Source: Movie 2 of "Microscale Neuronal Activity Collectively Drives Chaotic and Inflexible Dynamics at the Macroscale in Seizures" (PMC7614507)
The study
The authors image the brain of larval zebrafish at single-neuron resolution, in normal conditions and after a seizure-inducing drug, and ask how the activity of individual neurons relates to the dynamics of the whole network.

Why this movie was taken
It is an example recording of the lower drug dose, 5 mM pentylenetetrazole (PTZ, a GABA-A antagonist), added to the bath. Each fish was recorded for three consecutive 30 min blocks: no drug, 5 mM, then 20 mM. The larva is Tg(elavl3:H2B-GCaMP6s) in a pigment-deficient background, 6 days post fertilisation, not anaesthetised, held in agarose dorsal side up. GCaMP6s sits in the nuclei of neurons and gets brighter when calcium rises (shown here in grey). One two-photon plane is shown, out of 10 taken 15 µm apart; which plane and the orientation are not stated. Acquired at 2.73 frames per second, played at 2× speed; the file seems to repeat frames. About 1.05 × 1.03 µm per pixel in the original 512 × 512 images; no scale bar or clock.

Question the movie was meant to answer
What does neuronal calcium activity look like across this plane, in space and time, during exposure to 5 mM PTZ?

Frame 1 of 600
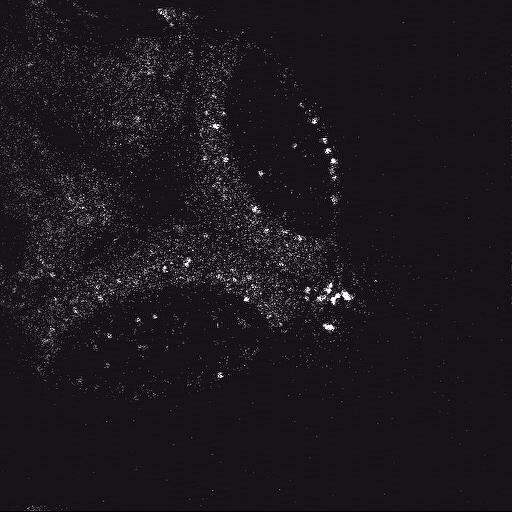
Larval brain neurons are being filmed while 5 mM PTZ weakens the inhibition that normally limits how far excitation spreads. The anatomy suggests a plane through the midbrain. Two large dark ovals are probably the left and right tectal neuropils, dark because they hold mostly axons and dendrites while this GCaMP6s is confined to nuclei. The dense band wrapping their inner sides would be the periventricular tectal neurons. The bright cluster near the midline is probably the dorsal forebrain end, perhaps habenula or pineal, and the fainter lobes opposite would be cerebellum and hindbrain.

Normally, GABA opens chloride channels through GABA-A receptors, restraining firing and keeping co-active groups small. PTZ blocks these receptors, so recurrent excitation can recruit more cells. The question is whether activity stays scattered or becomes shared across regions. Firing raises nuclear calcium, but nuclear GCaMP6s follows it slowly, over seconds, so it cannot resolve individual spikes.

In this frame the brain is not in a plane-wide discharge: most nuclei are dim, with isolated bright ones in the periventricular band, within the neuropil and along one tectum's outer rim. Some may be active; others may simply have high resting calcium or strong expression, which only changes over time can distinguish.

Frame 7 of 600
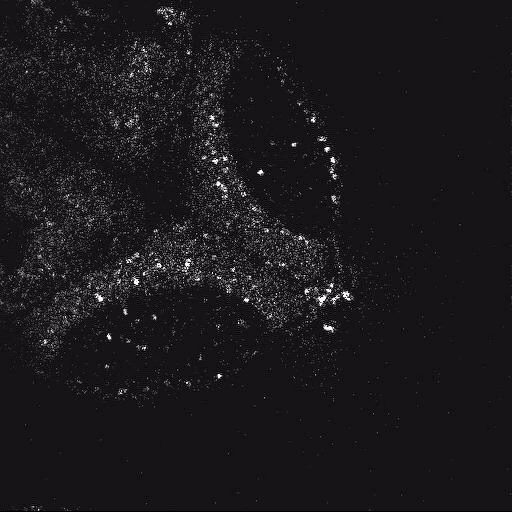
A group of neurons in the hindbrain-side band of one tectum becomes active together, while a smaller, tight group lights up in the other tectum and the network as a whole stays out of a plane-wide discharge. Over about two seconds the first of these bands brightens by some 40%, through several nuclei along the neuropil border and a few inside the neuropil. Across the midline, in the periventricular band of the tectum with the bright outer rim, the tight group beside the neuropil brightens and stays bright, while a bright nucleus in that band fades. Part of this is not calcium: the brain shifts by about a micrometre after the first frame and most regions brighten slightly, so the regional rise is safer than any single new nucleus.

Neurons in such a local group probably share input or excite one another, with PTZ making recruitment easier; within this clip that effect cannot be separated from ordinary spontaneous tectal activity. The outer-rim cells barely change and the midline cluster dims a little, favouring high resting signal there over a fresh burst.

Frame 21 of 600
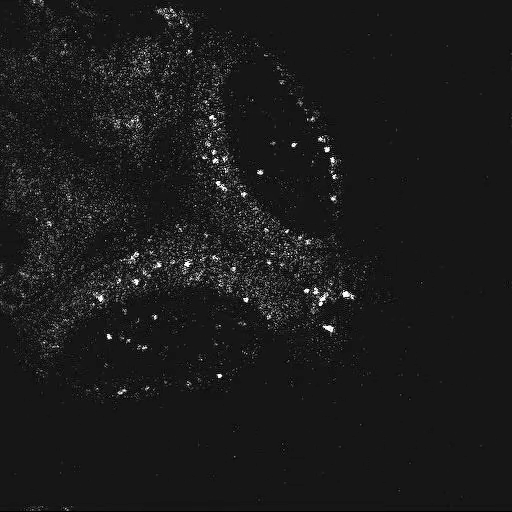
The shared activity in the hindbrain-side band of the rimless tectum subsides, and the tectal network settles into a sparse, local state. That band loses more than half of its recent rise within these five seconds, mostly as a diffuse dimming of closely packed nuclei, which fits neurons ceasing to fire while nuclear calcium clears over seconds. Elsewhere a few cells change independently. The clearest recruit is a periventricular neuron at the edge of the bright-rimmed tectum's neuropil, just beyond the tight co-active group, which brightens early and stays bright. In the rimless tectum, a neuropil neuron that was bright has faded, though its neighbours remain lit.

The tight group's persistence could reflect continued firing or slow decay of nuclear calcium and GCaMP6s; it does not by itself show prolonged bursting. The new neighbour may share excitatory input with that group, but one cell is too little to show spread. Residual inhibition probably still contains activity at this dose, since neither tectum recruits its wider population and the outer-rim cells stay nearly constant. The midline cluster and the neuropil dim slightly too, so a small drift in depth may add to the loss.

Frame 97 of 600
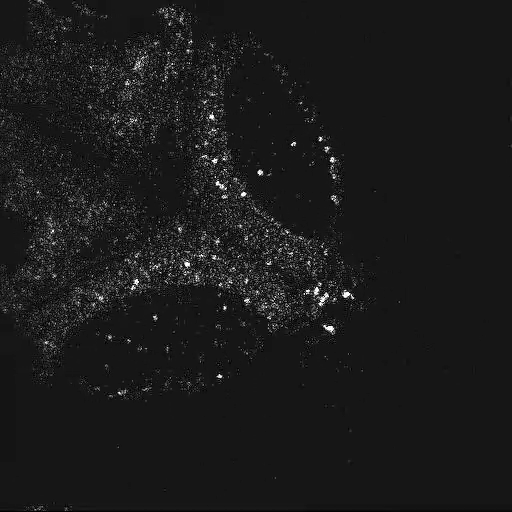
The tectal network is releasing part of its earlier activity without building toward a wider discharge. In the bright-rimmed tectum, the tight periventricular group breaks up over tens of seconds: several members dim early, while a few neighbours stay bright to the end and one nucleus beside a persistent pair brightens midway. In the other tectum, much of the bright set in the hindbrain-side band also fades, as do several neuropil neurons, while a few nuclei nearer the forebrain strengthen.

Fading at different times fits neurons ending their firing separately, followed by slow clearance of nuclear calcium. Cells that stay bright over this longer span either keep firing or have a high baseline. The outer-rim cells, so far nearly constant, lose about a quarter of their brightness together, mostly in the first half of the interval, and the rimless tectum's neuropil dims with them. Such a shared, slow loss at the surface fits a drift in depth or bleaching better than neurons falling silent, and some of the losses in the bands probably have the same origin.

Residual GABA inhibition, together with spike adaptation or synaptic depression, probably lets groups shut down before recruiting the wider tectum.

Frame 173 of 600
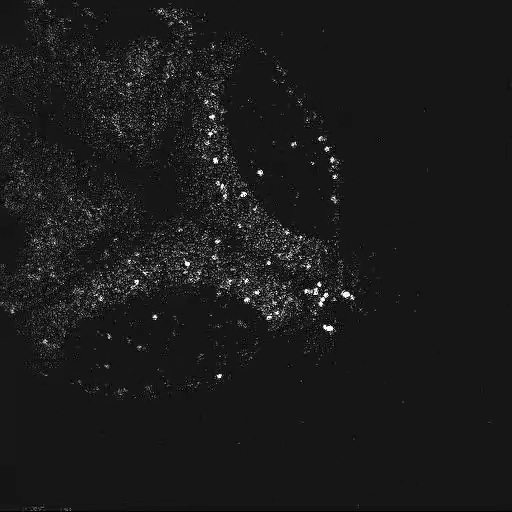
The tectum swings back from release toward recruitment, in three short episodes, each confined to a compact patch of neurons. The first comes near the middle of the interval: many nuclei in the part of the rimless tectum's periventricular band nearest the midline brighten together, then mostly subside. About eight seconds later a different patch, at the forebrain end of the same band, rises and falls. In the last few seconds the forebrain ends of both bands brighten at once, and they are still raised at the end. The outer-rim and midline cells hardly change, so neither a uniform gain in signal nor a large shift of focus explains patches that appear at different places and times.

A neuropil neuron in the bright-rimmed tectum fades for some seconds meanwhile.

Compact groups of this kind probably reflect recurrent excitation or common input. Recurring groups of co-active neurons are also known in the drug-free larval tectum (PMC8075578), so PTZ may enlarge or ease them without being needed for them. Because each episode collapses without spreading plane-wide, the remaining inhibition or neuronal fatigue probably still stops it.

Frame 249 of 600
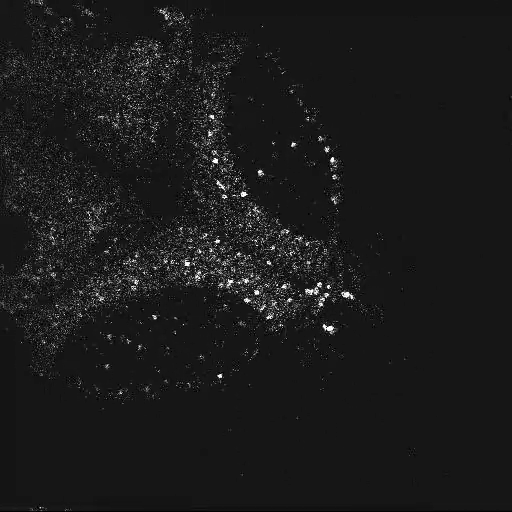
The tectal network recruits broadly again, first in both tecta and then in one. About five seconds before the end, neurons at the forebrain ends of both periventricular bands brighten together, along with a patch of the rimless tectum's band nearer the midline. The bright-rimmed side then falls back almost to its starting level. In the last second or two the rimless tectum rises a second time, now along a longer stretch of the forebrain-side half of its band, and it is still raised at the end.

A common input to both sides, or excitation passing between them, probably drives the shared rise, with PTZ letting weakly driven neurons join. The second rise needs no such link, since only one tectum takes part. The frames cannot tell whether the first episode primes the second. Spontaneous assemblies remain possible. The steady rim cells, unchanged hindbrain-side tissue and unchanged brain position argue against a uniform gain in signal or a tilt. With no plane-wide discharge, residual inhibition probably still limits recruitment.

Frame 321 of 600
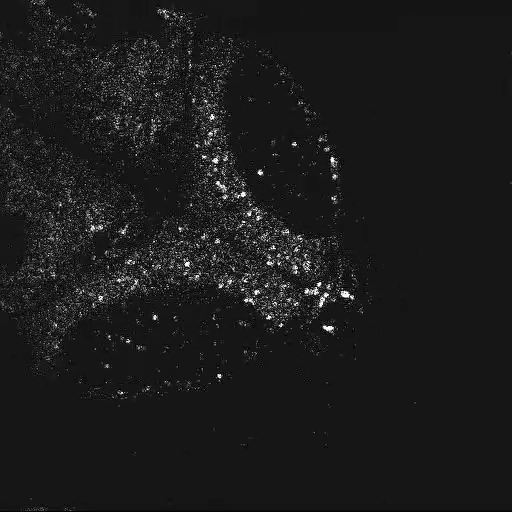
The raised activity does not escalate; it passes between compact tectal groups. The rimless tectum's group fades first and partly returns within ten seconds, then a group in the middle of the bright-rimmed tectum's band brightens as the rimless one is low. Some seven seconds later the rimless tectum's forebrain end lights up again. By the end, a tight cluster at the forebrain end of the bright-rimmed band rises sharply, while several neurons also strengthen in its hindbrain-side band.

PTZ probably lets excitation or common input engage successive groups, while adaptation and remaining inhibition quiet those already active. The alternation does not establish propagation from one tectum to the other.

At the same moment as this last rise, small clusters of nuclei in the hindbrain-side tissue, probably cerebellar or tegmental, brighten at roughly matching places on both sides of the midline. The brain does not move measurably, and rim and neuropil neurons hold their level, so these are most likely neurons firing. Activity therefore reaches beyond the tectum, perhaps through input shared by both regions.

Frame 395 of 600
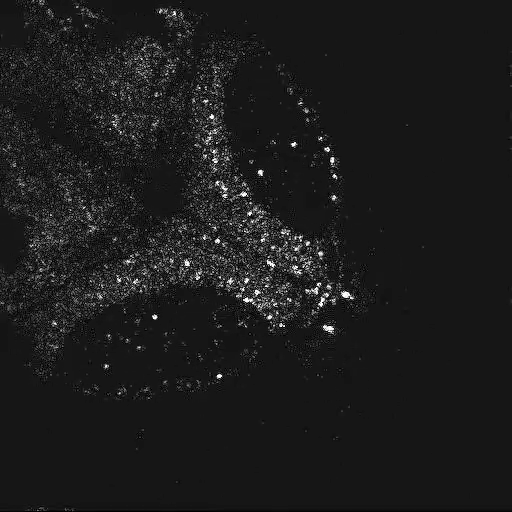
The tectal network now recruits repeatedly and no longer falls back to its earlier level between episodes. Just after the start the forebrain-side groups of both tecta peak almost together, about one and a half seconds apart. The rimless tectum's forebrain end rises again about two thirds of the way through, and the bright-rimmed tectum's forebrain-side cluster rises strongly in the last two seconds. Between these episodes both forebrain-side bands stay brighter than they were a minute earlier, by roughly a quarter in the bright-rimmed tectum and less in the other. A single nucleus at the forebrain end switches on early and holds, as does a neuron near the hindbrain-side neuropil border.

Repeated engagement of the same region suggests locally connected assemblies or recurring common input. The raised level between episodes could mean that PTZ is lifting background firing, or that new calcium rises begin before the last has cleared; a slow change of depth could add a little, though neurons keep their positions.

The brief rise in probable cerebellar or tegmental cells fades early, and a smaller group on one side brightens again at the end, alongside the tectal cluster. Spread beyond the tectum is intermittent rather than sustained.

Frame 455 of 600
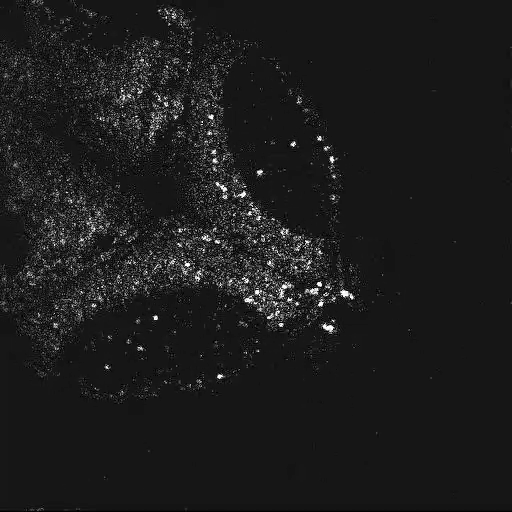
Neurons on both sides of the probable cerebellar or tegmental tissue begin to fire together in the last second, after tens of seconds of tectal episodes. By the end this tissue is already about a third brighter on both sides of the midline. Before that, the forebrain-side groups of both tecta rise together about eight seconds into the interval and again some four seconds before the end. The rimless tectum then keeps climbing, so it is raised when the hindbrain-side tissue starts.

The paired late rise fits common input, or hindbrain circuits firing together around a movement attempt, with PTZ letting more cells join. The brain does begin to shift as it starts, by less than a micrometre, too little to account for so large and symmetrical a change. In larval zebrafish, swim-related signals reach many cerebellar granule cells (PMC6374073), so cerebellar nuclei would be expected to brighten around a swim attempt.

Whether the tectal rise helps to start this activity, or merely precedes it, the frames cannot say. Rim and neuropil neurons barely change, which argues against a uniform gain in signal, and most of the tectum does not join, so this is not yet a plane-wide discharge.

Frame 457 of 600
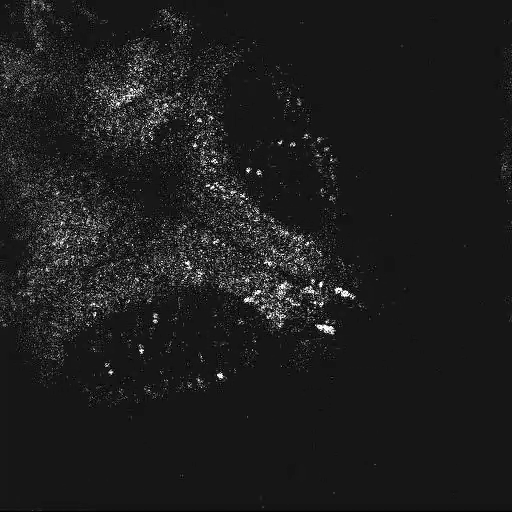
The larva makes a sudden movement, probably a swim attempt or twitch by this unanaesthetised fish, while the probable cerebellar or tegmental neurons keep getting brighter. Within about a second, the brain tilts slightly and then jerks. Isolated neuropil neurons in both tecta each appear as close pairs, because single nuclei were caught in two positions; they are not newly recruited neighbours. The offset, roughly 10 µm in one tectum, differs in size and direction in the other and is small at the forebrain end, as if the head rotated or flexed.

Motor circuits in the hindbrain and spinal cord probably drove the muscles, and PTZ may have made that discharge easier. Convulsive swimming is known in PTZ-treated larvae, but one jerk could equally be ordinary spontaneous movement.

Tectal calcium cannot be read reliably in this blurred frame. The hindbrain-side tissue can be followed more safely: it climbs steadily from frame to frame on both sides, before the jerk and through it, although the displacement reverses direction. A tilting plane would be expected to change brightness in both directions, so a genuine calcium rise around the motor event is the better reading. It starts about a second before the jerk.

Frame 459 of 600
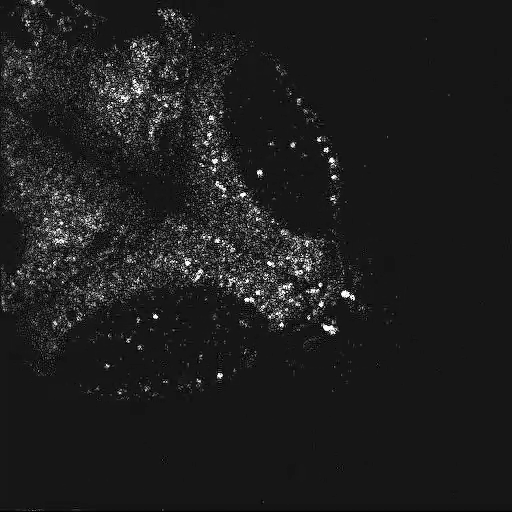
The movement ends almost at once, and the probable cerebellar or tegmental neurons are at the peak of a strong, two-sided calcium rise. In less than a second the head settles to within about a micrometre of its former place; paired neuropil nuclei collapse to one each in both tecta and the bright-rimmed tectum's outer row resolves into separate nuclei. That confirms displacement rather than recruitment of those cells. So quick a recovery fits a brief twitch or single swim bout, not sustained convulsive movement, with the agarose probably pulling the head back.

With the brain nearly back in place, the hindbrain-side tissue is about twice as bright as before on both sides of the midline, and more than half of its nuclei have risen by a third or more. This is the largest shared event so far outside the tectum. It probably combines motor commands, copies of them sent to the cerebellum and sensory feedback, with PTZ possibly letting more neurons join.

The tectum takes a small share: some neurons at the forebrain end of the rimless tectum rise with it, but the typical band nucleus hardly changes. The discharge is therefore regional, not plane-wide.

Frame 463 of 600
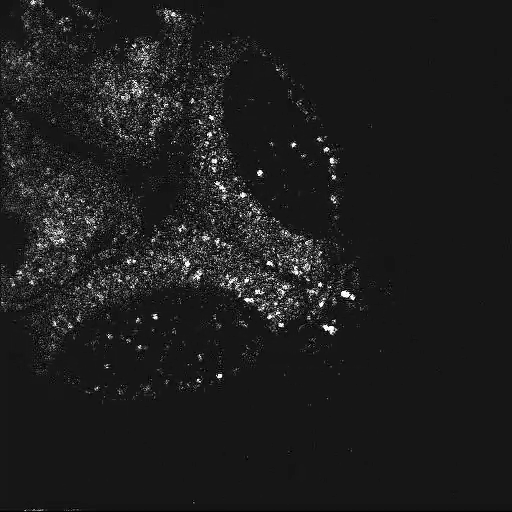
The hindbrain-side discharge is over and its calcium is clearing, while the brain stays nearly still after the twitch. Over about one and a half seconds the probable cerebellar or tegmental tissue loses roughly a sixth of its rise on one side and a third on the other, yet the same nuclei remain the brightest ones. Nuclear GCaMP6s in this kind of larva fades with a decay time near two seconds (PMC7694941), so a gradual fall over several seconds is what neurons leave behind when they stop or slow their firing. The brightest neuropil neurons in both tecta and the outer row of the bright-rimmed tectum hold their positions to well under a micrometre.

The forebrain-side group of the rimless tectum, which had risen along with the movement, also begins to fall. In its hindbrain-side band more separate nuclei become visible, through recruitment of a few cells or a slight remaining change of depth.

Neither tectum joins a wider discharge yet. Adaptation and the inhibition left at this dose probably ended the hindbrain-side burst before it could recruit the rest of the plane.

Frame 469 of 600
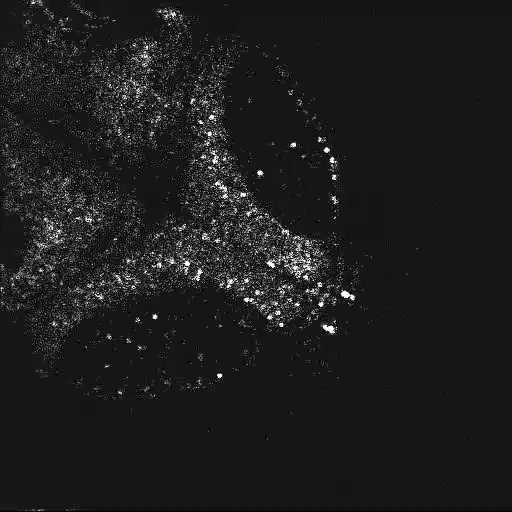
The bright-rimmed tectum now recruits a large group of neurons, about four seconds after the twitch. In the forebrain-side half of its periventricular band many closely packed nuclei brighten together within about a second, lifting the region by about a fifth, and a stretch of the hindbrain-side band rises with them. The rise is still held at the end. The rimless tectum does not follow: its forebrain-side band dims slightly over the same second. The probable cerebellar or tegmental tissue keeps fading steadily.

A rise this abrupt, in one tectum only, looks like an assembly firing together. The brain moves by only about a third of a micrometre over the interval, and the neighbouring neuropil and outer-row cells stay in place and gain little, so a gain in signal is unlikely; continued settling in depth can have added only part of it.

Sensory feedback from the movement, input from the hindbrain-side burst or local recurrent excitation, eased by PTZ, could drive such a response. The delay of several seconds does not establish a link, since similar groups in this tectum have fired without any movement. No plane-wide discharge follows.

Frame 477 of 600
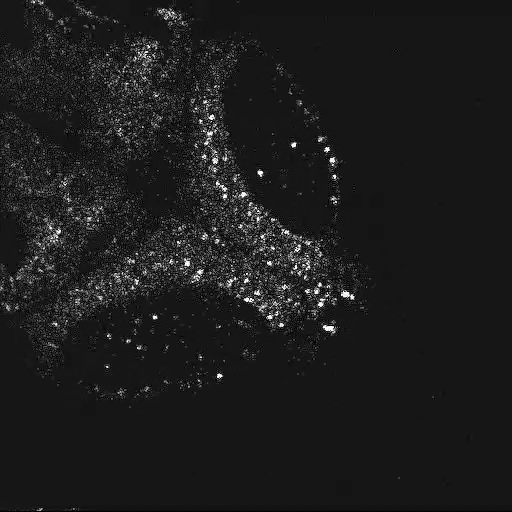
The tectal recruitment that followed the twitch subsides within three seconds. The closely packed glow at the forebrain end of the bright-rimmed tectum fades by nearly its whole rise and separates into individual nuclei, and its hindbrain-side band dims as well. This speed fits neurons that stopped firing: nuclear GCaMP6s in comparable larvae decays with a time constant near two seconds (PMC7694941), and this region's earlier rises ended over similar times. The probable cerebellar or tegmental tissue, still clearing calcium from its own burst, dims further on both sides. The large neuropil neurons and outer-row cells hold position and brightness, so settling of the brain explains little of it.

Several nuclei still stand out along the neuropil border, including a small cluster midway along the band. These neurons may go on firing, with PTZ easing their recruitment, or may simply have a higher baseline.

Adaptation, synaptic depression and remaining inhibition probably silence the weakly driven majority first. Neither tectum joins a wider discharge, so the movement and the burst around it have not set off a self-sustaining seizure-like state in this plane.

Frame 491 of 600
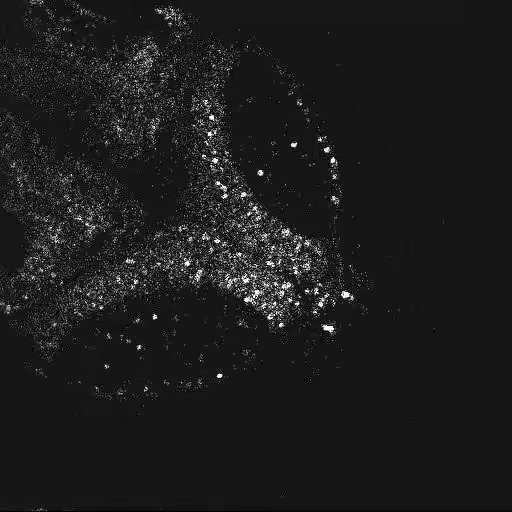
The rimless tectum now recruits its own forebrain-side neurons in one abrupt step. Little happens there for about four seconds; then, within less than a second near the end, many dim, closely packed nuclei brighten together and lift that half of the band by about 40%. By the end the rise has already peaked. More than half of the nuclei resolved there take part. The bright-rimmed tectum is only slightly raised, so this is mainly a one-sided event, the counterpart of the one its neighbour fired eight seconds earlier. Small clusters in the hindbrain-side tissue on both sides of the midline brighten at the same moment, hinting at input shared beyond the tectum.

So steep an onset fits an assembly firing nearly together, through recurrent excitation or common input, with PTZ easing entry. The largest neuropil neurons and outer-row cells barely change and the brain does not move measurably, so neither a gain in signal nor a tilt explains it.

In the bright-rimmed tectum a short chain of nuclei along the neuropil border persists. The rise remains regional, well short of a plane-wide discharge, and ten seconds or more separate it from the twitch.

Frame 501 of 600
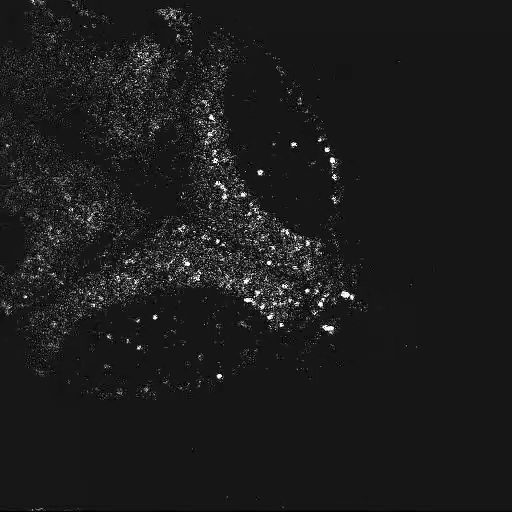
The forebrain-side recruitment in the rimless tectum stops building and subsides, so it does not grow into a discharge. The closely packed nuclei lose half of their rise in about one and a half seconds and are nearly back to their earlier level within four, leaving separate bright neurons, several of them along the neuropil border. The slightly raised forebrain-side band of the bright-rimmed tectum falls with them. Adaptation, synaptic depression and remaining GABA-A inhibition probably let the weakly driven majority fall silent first, while a few strongly driven or high-baseline neurons stay bright.

The short chain in the bright-rimmed tectum's band, the largest neuropil neurons and the midline cluster hold, and the brain stays in place to within a fraction of a micrometre, so a loss of signal or a tilt is unlikely. The probable cerebellar or tegmental tissue dims a little further, consistent with the tail of its burst around the twitch and the end of the small paired clusters.

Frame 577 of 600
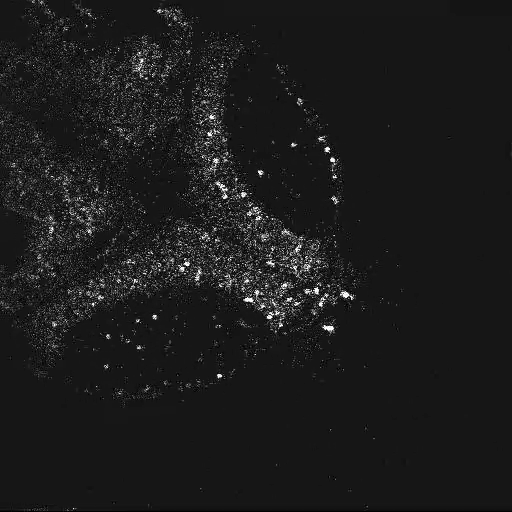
The tectal network keeps recruiting, group after group, rather than falling quiet. Over less than half a minute the forebrain-side band of the rimless tectum brightens three times, roughly every six seconds, the third time by about a quarter. The bright-rimmed tectum joins weakly in these, and then its own forebrain-side cluster fires in the last second or two. Each rise involves many dim, closely packed nuclei and subsides within seconds. Between them the short chain on the bright-rimmed tectum's neuropil border persists, and single neurons in both bands come and go.

Such turnover fits local excitation or shared input briefly engaging compact groups, with adaptation and the GABA-A inhibition that 5 mM PTZ leaves intact probably ending each episode. Both forebrain-side bands also sit well above their level at the start of the recording, as they did before the twitch, so the movement is not what raised them.

In the probable cerebellar or tegmental tissue on the rimless tectum's side, the signal begins to creep up over the second half of the interval, with no matching rise across the midline. That could be slow recruitment or drift in depth. The twitch has left no plane-wide synchronous state.

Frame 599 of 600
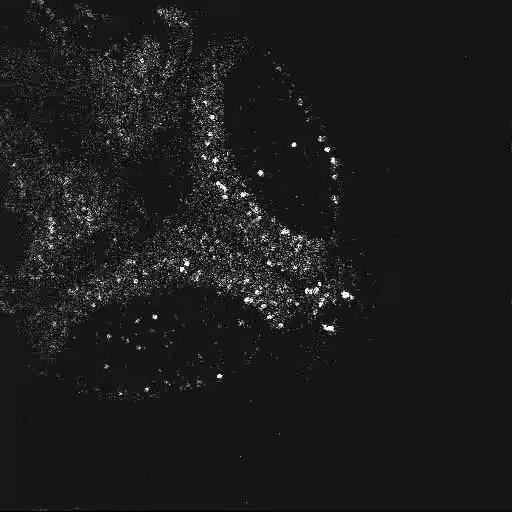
The tectal network ends the recording as it has behaved for its second half, with the two sides taking turns. Within these eight seconds, a patch in the bright-rimmed tectum's forebrain-side band brightens early and holds for about two seconds; as it fades, a stretch along the rimless tectum's band rises by about a quarter, peaks some two and a half seconds before the end and sinks back. The short chain and the largest neuropil neurons persist. The one-sided rise in the probable cerebellar or tegmental tissue levels off and eases.

Across the recording, 5 mM PTZ coexists with brief regional rises, some bilateral, that subside within seconds, on a tectal baseline that climbs, and with one strong hindbrain-side burst around a twitch. The GABA-A inhibition left at this dose, with adaptation, probably keeps recruitment regional. A drug-free recording of apparently the same plane shows regional tectal rises of similar size, so these alone are not a PTZ effect. It shows neither the climbing baseline nor a burst of that size, but one clip of each cannot prove that PTZ caused them, and a wider discharge in other planes or at other times remains possible.

